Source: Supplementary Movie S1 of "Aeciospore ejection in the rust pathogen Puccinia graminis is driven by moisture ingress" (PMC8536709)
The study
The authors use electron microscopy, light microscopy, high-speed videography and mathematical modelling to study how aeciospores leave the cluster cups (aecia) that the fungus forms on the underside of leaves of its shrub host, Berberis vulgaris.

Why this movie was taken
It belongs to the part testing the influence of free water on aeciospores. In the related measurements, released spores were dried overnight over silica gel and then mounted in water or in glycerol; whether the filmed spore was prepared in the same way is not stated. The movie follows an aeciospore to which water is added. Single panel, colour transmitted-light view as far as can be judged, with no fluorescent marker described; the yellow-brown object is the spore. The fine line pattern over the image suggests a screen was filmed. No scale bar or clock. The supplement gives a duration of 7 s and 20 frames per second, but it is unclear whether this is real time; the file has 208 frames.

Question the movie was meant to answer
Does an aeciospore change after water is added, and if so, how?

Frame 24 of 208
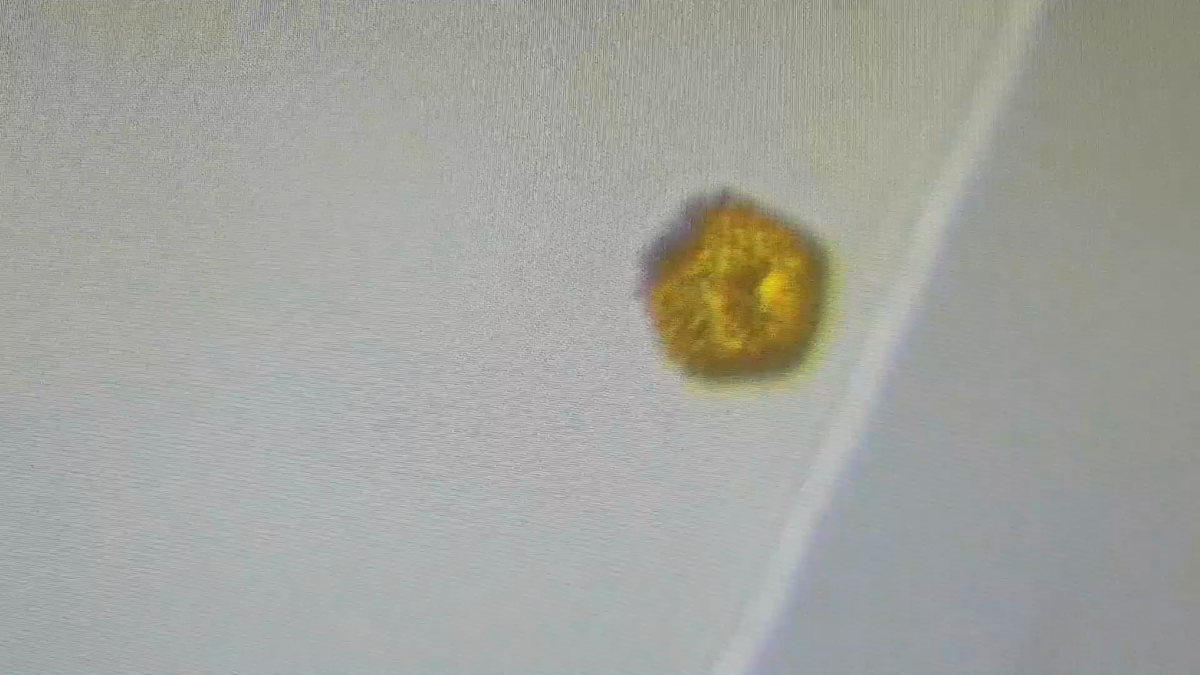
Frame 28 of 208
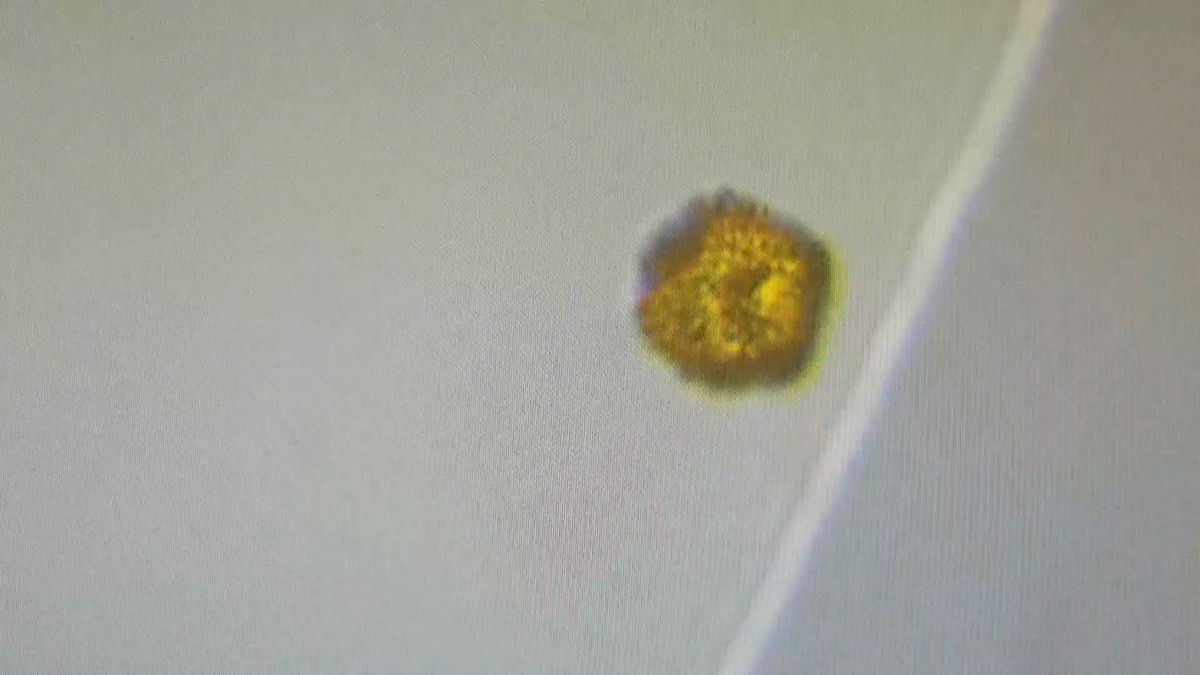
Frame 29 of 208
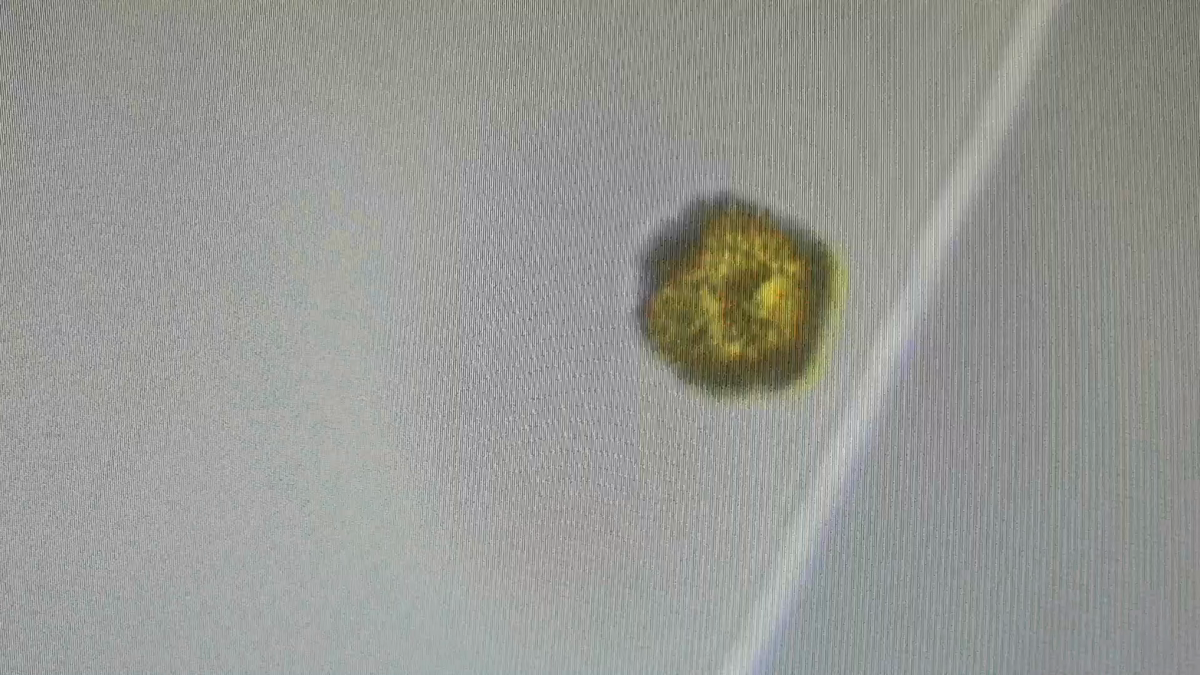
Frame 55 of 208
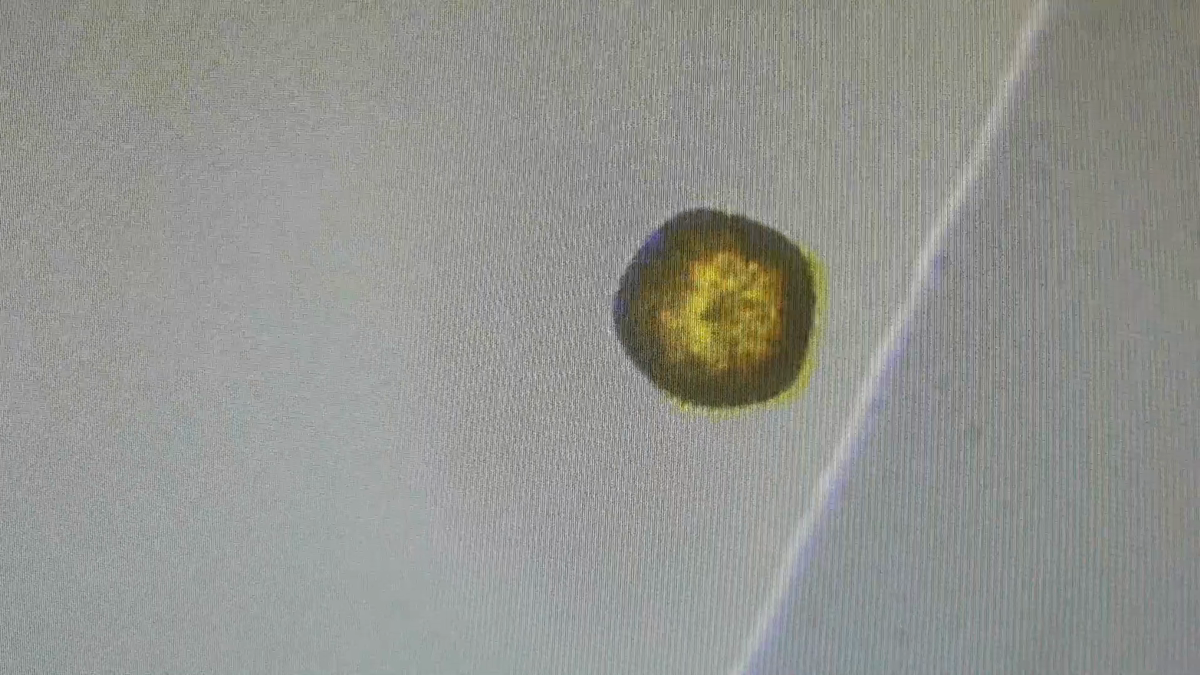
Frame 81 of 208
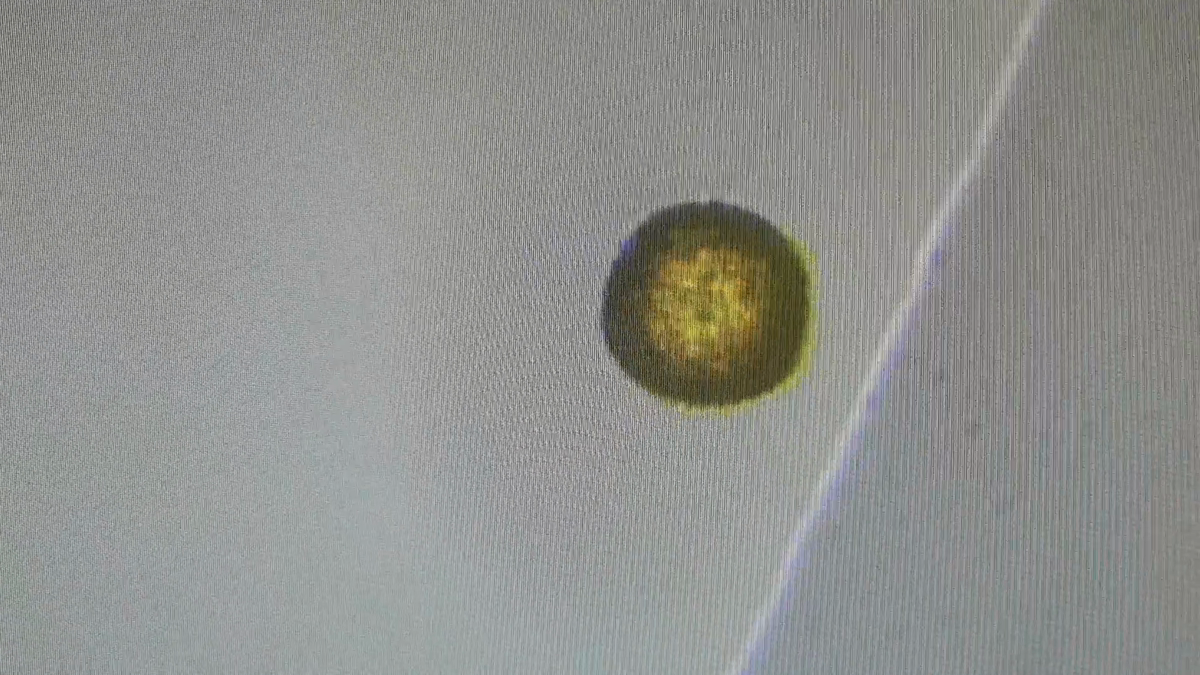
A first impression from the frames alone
Swelling rate is not a simple decay: quick, slow, faster, then slowing. Seen: early enlargement, a slow gain during corner loss (about 4% over frames 55-81), a faster gain in all directions (about 7-8% over frames 81-107), then slowing to a plateau. Established: uptake into a simple elastic cell should mostly slow with time. Inference: early water may fill hidden depth by everting faces, or the wall may soften as it soaks and then yield. Refocusing and a possible change of orientation weaken the comparison between phases.

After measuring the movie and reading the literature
One wetted spore's outline growth speeds up midway
In the one rust spore filmed, the outline does not grow ever more slowly after water arrives: it widens quickly, then slowly, then about twice as fast as its last corners disappear, and finally settles as a round spore.

This rests on one spore and one wetting event (1 of 1). Depth, a clock, osmotic steps, killed spores and replicates, which any mechanism would need, are missing. The outline's behaviour is seen; its cause is inferred.

A dry, angular aeciospore sits still until water sweeps past between frames 23 and 24, leaving a meniscus just to its right. The first reader said its outline then grows quickly, slowly, faster, and levels off. The pixels support this, with a caution about the start.

From frame 24 to 44 the diameter rises from about 187 to 204 pixels while slowing, but out of focus. At frames 44-52 someone refocuses: the meniscus line narrows from about 28 to 17 pixels and the spore seems to shrink. That shrink is optical, so the early sizes cannot be joined to the later ones.

From frame 55 focus is constant, and fixed specks show magnification steady within half a percent. Diameter grows 0.27 pixels per frame until frame 81, then 0.51, then 0.67, then falls to nearly nothing by frames 150-175. The middle rate is 2.14 times the preceding one (2.00-2.30), peaking near frame 102; a single exponential fits far worse than a sigmoid. The unfocused early rate was higher still, so this is a second rise, not a simple delay.

Some results cut both ways. The spore moves about a fifth of its diameter away from the meniscus, fastest in this period, and its interior pattern changes, as rolling would cause. But the motion is sideways, and the vertical extent, which such rolling preserves, also accelerates. Other rotations remain possible. Hand shake is similar across phases, but uneven replay of the filmed screen cannot be excluded.

I infer two stages: water first fills out faces with modest widening, then the rounded wall expands as a whole. For it, the five-cornered shape nearly vanishes as the rate peaks, and growth is uneven before and even after. Against it, two- and three-fold irregularities persist, the quick early widening is not simply predicted, and constant uptake from frame 55 would need a spore with 0.73 of the volume of a sphere of equal outline, below about 0.87 for a dodecahedron. A real rise in uptake, through a softening wall or leakier membrane, may contribute. A 1% decline at the end is unexplained.

The paper reports expansion and rounding but, in the parts read, only endpoint sizes (Fig. 1i; text). Its other two movies show ejection and cannot test repetition. What is left as new is the order of growth phases in one spore.

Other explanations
Percentages are for each as a main cause; they may overlap.

1. Refocusing or magnification change. Explains the false shrink at f44-54. For f81-107, against it: constant line width and speck spacing, green and red half-maximum edges agree. In its favour: the spore's own edge widens from 5 to 7.5 px, as a taller spore in fixed focus would give. 3%.

2. Rolling. For: about 50 px sideways travel, fastest at f85-115, with texture change. Against: motion is almost purely horizontal, yet vertical extent also accelerates: 197.7 (f61), 201.8 (f79), 213.2 (f97), 221.4 px (f109), a check. Rotation about other axes is not excluded. 10%.

3. Change of playback speed. Not decided: no clock. Hand shake per frame is similar, 1.00, 1.18, 1.13 px at f55-81, 81-107, 107-133, which argues against a change in the phone recording only. The filmed screen could have replayed unevenly. 208 frames and the stated 7 s fit about 30 frames/s (arithmetic). 7%.

4. Softening or yielding wall, or rising membrane permeability. For: the geometric account strains, and outline area grows 39% after f55, so the wall must expand. No direct test. 35%.

5. Meniscus force flattening or releasing the spore. Against: the line stays fixed to the glass within about 3 px. For: the spore moves away from the meniscus in the fast phase; film thickness is unknown. 10%.

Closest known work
Nearest: PMC8536709 (source; opened): same species, same movie, same expansion and rounding; endpoints only. Left as new: the order and size of the growth phases in this one spore.
PMC7242427 (opened by keyword): membrane-stretch swelling model whose approximate solution is a saturating exponential in volume; no facets or rounding delay. The outline-based volume proxy here does not follow that form.
PMC4784744 (opened by keyword): Rhizopus germination swelling, citing older work for a constant water uptake per unit surface; glucose-dependent; no mid-course doubling in the passages read.
PMC12008421 (opened by keyword): single rice pollen diameter against time, with rocking; exudation and shrinkage before hydration.
PMC8748641 (opened by keyword): Arabidopsis pollen hydration, about 44% volume gain over minutes; no comparable phases in the passages read.
Rounding before stretching in swelling cells such as red cells is general knowledge that I did not confirm in a paper.

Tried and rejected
1. The blue-threshold curve alone exaggerates early growth and shows a false shrink at f42-54; replaced by half-maximum edges.
2. Intensity registration of the specks lost lock; replaced by speck matching with a mirrored control.
3. Back-extrapolating the exponential tail gave negative volumes.
4. Hand-shake frequency as a clock was not usable; only step size was used.
5. Texture change as proof of facet eversion: rejected, because the spore also moves and the refocus alone lowers the same correlation to 0.42-0.45 at f48-54.
6. 'Fastest after a delay': rejected, because the out-of-focus early rate exceeds the mid-course peak.
7. Ten literature searches found no aeciospore swelling time course.

